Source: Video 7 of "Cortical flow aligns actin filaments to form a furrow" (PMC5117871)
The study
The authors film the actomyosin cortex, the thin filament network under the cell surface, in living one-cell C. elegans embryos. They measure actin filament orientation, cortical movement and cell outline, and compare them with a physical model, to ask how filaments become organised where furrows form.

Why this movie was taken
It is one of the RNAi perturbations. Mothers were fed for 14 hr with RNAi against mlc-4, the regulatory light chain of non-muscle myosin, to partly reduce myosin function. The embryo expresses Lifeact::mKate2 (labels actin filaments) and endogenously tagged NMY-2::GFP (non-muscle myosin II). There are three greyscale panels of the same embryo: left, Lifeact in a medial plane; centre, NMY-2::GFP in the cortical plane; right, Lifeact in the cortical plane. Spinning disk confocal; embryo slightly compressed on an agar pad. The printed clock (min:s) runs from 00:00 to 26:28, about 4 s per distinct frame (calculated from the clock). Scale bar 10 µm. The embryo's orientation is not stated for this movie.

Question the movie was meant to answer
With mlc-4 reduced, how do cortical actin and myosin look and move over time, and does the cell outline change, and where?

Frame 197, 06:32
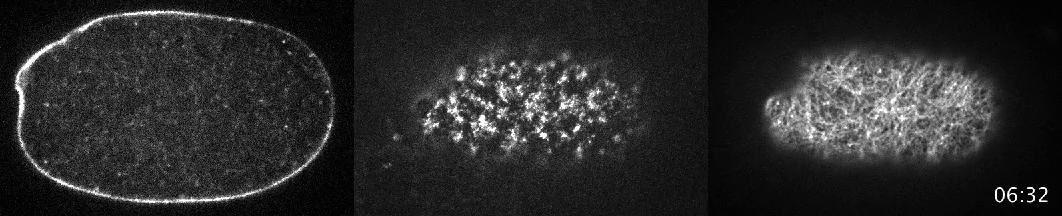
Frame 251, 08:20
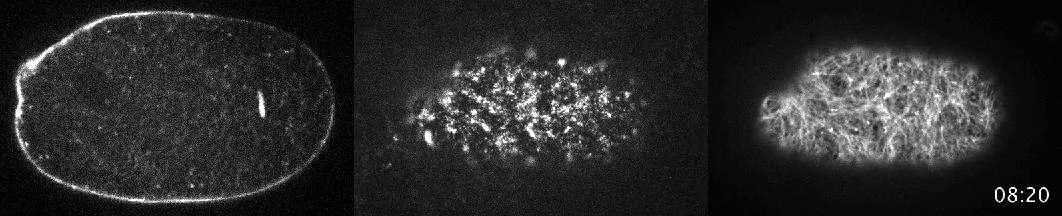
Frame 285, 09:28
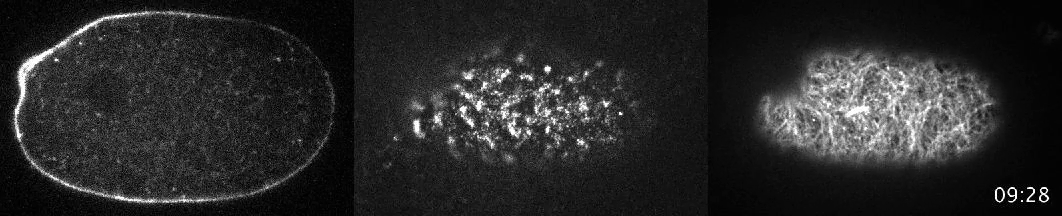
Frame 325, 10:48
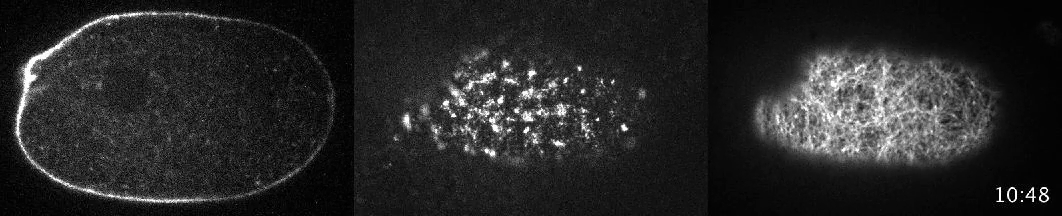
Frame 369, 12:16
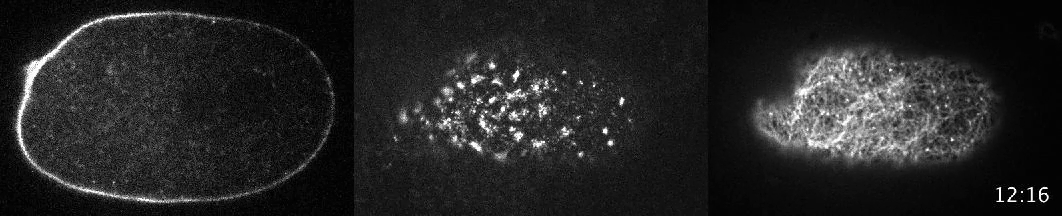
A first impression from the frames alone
A Lifeact-positive rod at the cortex travels lengthwise, several times faster than the cortex. Between 09:28 and 09:48 the rod moves about 4 µm toward the anterior, and its path is close to its own long axis. That is roughly 10-12 µm/min, against 2-3 µm/min for NMY-2 foci. Cytoplasm dragged by the cortex would not be expected to outrun it, so passive carriage by cortical drag is a poor explanation. No matching rod is seen in NMY-2. Inference: the rod may be guided along a track such as microtubules, driven by polymerisation, or drifting in a faster local stream. It could also be a stable actin-rod assembly, a Lifeact artefact or a foreign body; its identity is unknown.

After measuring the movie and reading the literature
Fast actin rods match known actin comets
In one worm embryo, bright actin rods 3-4 µm long glided along their own axes at about 11 µm per minute in three of three sightings, one of them about four times faster than the cell cortex around it, which fits the actin "comets" already described in this embryo in 2007.

What the claim most needs cannot be run on this file: no cargo, tubulin, second actin probe or drug is available, and an attempt to see treadmilling inside the rod was inconclusive. The mechanism is therefore borrowed from the literature; the motion is measured.

The rod is real. In the cortical Lifeact plane of this mlc-4(RNAi) zygote a straight 4.1 µm rod appears at about frame 277, glides 6.7 µm toward the anterior in 36 s, and is gone by 305. It moves at 10.7 µm/min with its axis within about 5° of its path, and both ends advance together until it leaves focus. The cortex beside it moves at 2-3.6 µm/min. Cortical drag cannot explain it.

Two medial-plane rods behave alike, making 3 of 3 sightings, in one embryo and perhaps only two objects. One crosses the posterior cytoplasm at 0.177 µm/s, while texture next to it drifts at 0.5-1.4 µm/min. The other moves toward the posterior near the anterior end at 0.185 µm/s, turning with its curved path; streaming of 2-6 µm/min there may contribute. No rod is visible in NMY-2, but a weak signal is not excluded.

In the other movies the support is weaker. A screen that recovers both medial rods here finds no straight moving rod in 0 of 4 other medial movies. Shorter or curved moving bodies do occur: the wild-type Video 1 has a clear curved comet up to 3.9 µm. But tracks in Videos 1 and 5 had axes 15-71° from their motion and slower fitted speeds. So lengthwise gliding is counted only in the main movie.

The source paper does not mention moving rods; Fig 4 and its two supplements, opened, concern flow, alignment and furrowing. Velarde et al. 2007 (PMC2323969, opened) describe actin comets in this embryo at 0.22 ± 0.10 µm/s, in the cytoplasm and near the cortex, with no consistent direction, phalloidin-positive, and not reduced by nmy-2 RNAi. Place, stage, speed and indifference to myosin match; straightness and the missing bright head do not match so well.

I take the rods to be these known comets (about 78%). A stiff rod hauled along microtubules is the main rival (about 12%). Whether mlc-4 loss straightens comets is untested: one embryo, with a cut chosen afterwards. A sound observation, with a largely known explanation.

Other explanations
1) Preformed stiff actin rod or bundle carried by a motor on microtubules, ~12%: fits the constant length, straightness and missing head; no tubulin channel, so untested. 2) Passive carriage by cortex or stream, ~4%: against it, cortex 2-3.6 and posterior cytoplasm <=~2 µm/min versus 10.7; not excluded as a contribution to the anterior medial rod, where flow is 2-6 µm/min along its path. 3) Lifeact-induced rod or thickening, ~3%: comets were seen with GFP::MOE and with phalloidin in wild type, but no second probe here. 4) Foreign body or bacterium with an actin tail, ~2%: no DNA channel here; Velarde et al. saw no DAPI at comet tips. 5) Tilted static rod crossing focus or splice/display artefact, ~1%: both ends move ~6 µm together and motion is smooth over at least 9 consecutive frames.

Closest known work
PMC2323969 (Velarde et al. 2007, BMC Dev Biol), opened: 'highly dynamic actin-rich comets' in the cytoplasm and near the cortex of the one-cell C. elegans embryo, no consistent direction, variable length, 0.22 +/- 0.10 µm/s (n = 21), number peaking around prometaphase, lowered by arx-1, cdc-42 and pfn-1 RNAi but not nmy-2 RNAi, phalloidin-positive in wild type, no DAPI at tips. Same: organism, stage, actin label, locations, speed, presence despite reduced myosin. Differs or left as new: mlc-4 RNAi, Lifeact::mKate2, straight rods, local comparison with cortical flow; these are details rather than a new phenomenon. PMC7279410 (review), opened: the passages returned for comet/rod do not discuss comets. PMC9477739 (actin condensates), PMC11599240 (Lifeact overexpression in muscle), PMC6679585 (filopodia): not opened, search openings only; different structures.

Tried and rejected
Treadmilling test: ambiguous, with saturation and cortical contamination. First broad rod detector: swamped by rim and furrow; replaced by a stricter screen, which still returns many rim and furrow tracks in every movie, so its zeros rest on solidity plus position. Automatic fit for the anterior medial rod (0.079 µm/s, mismatch 49°) came from another object entering the box; replaced by the a check track (0.185 µm/s). Sum-profile speed for the cortical rod (3.95 µm/min) was pulled down by cortical background; end tracking and segmentation agree on ~10 µm/min. In the other movies the fits run 0.025-0.152 µm/s (wild-type C 0.025, B 0.068, A 0.125; nop-1 A 0.152, B 0.125), below the rods; median steps (0.10-0.23) are inflated by jitter, so neither alone proves equal speed. Object identity: cortical rod (last ~303) to anterior medial rod (347) needs ~0.18 µm/s including 12 µm depth, so may be one object; posterior to cortical would need ~0.6 µm/s, so probably at least two (inference).

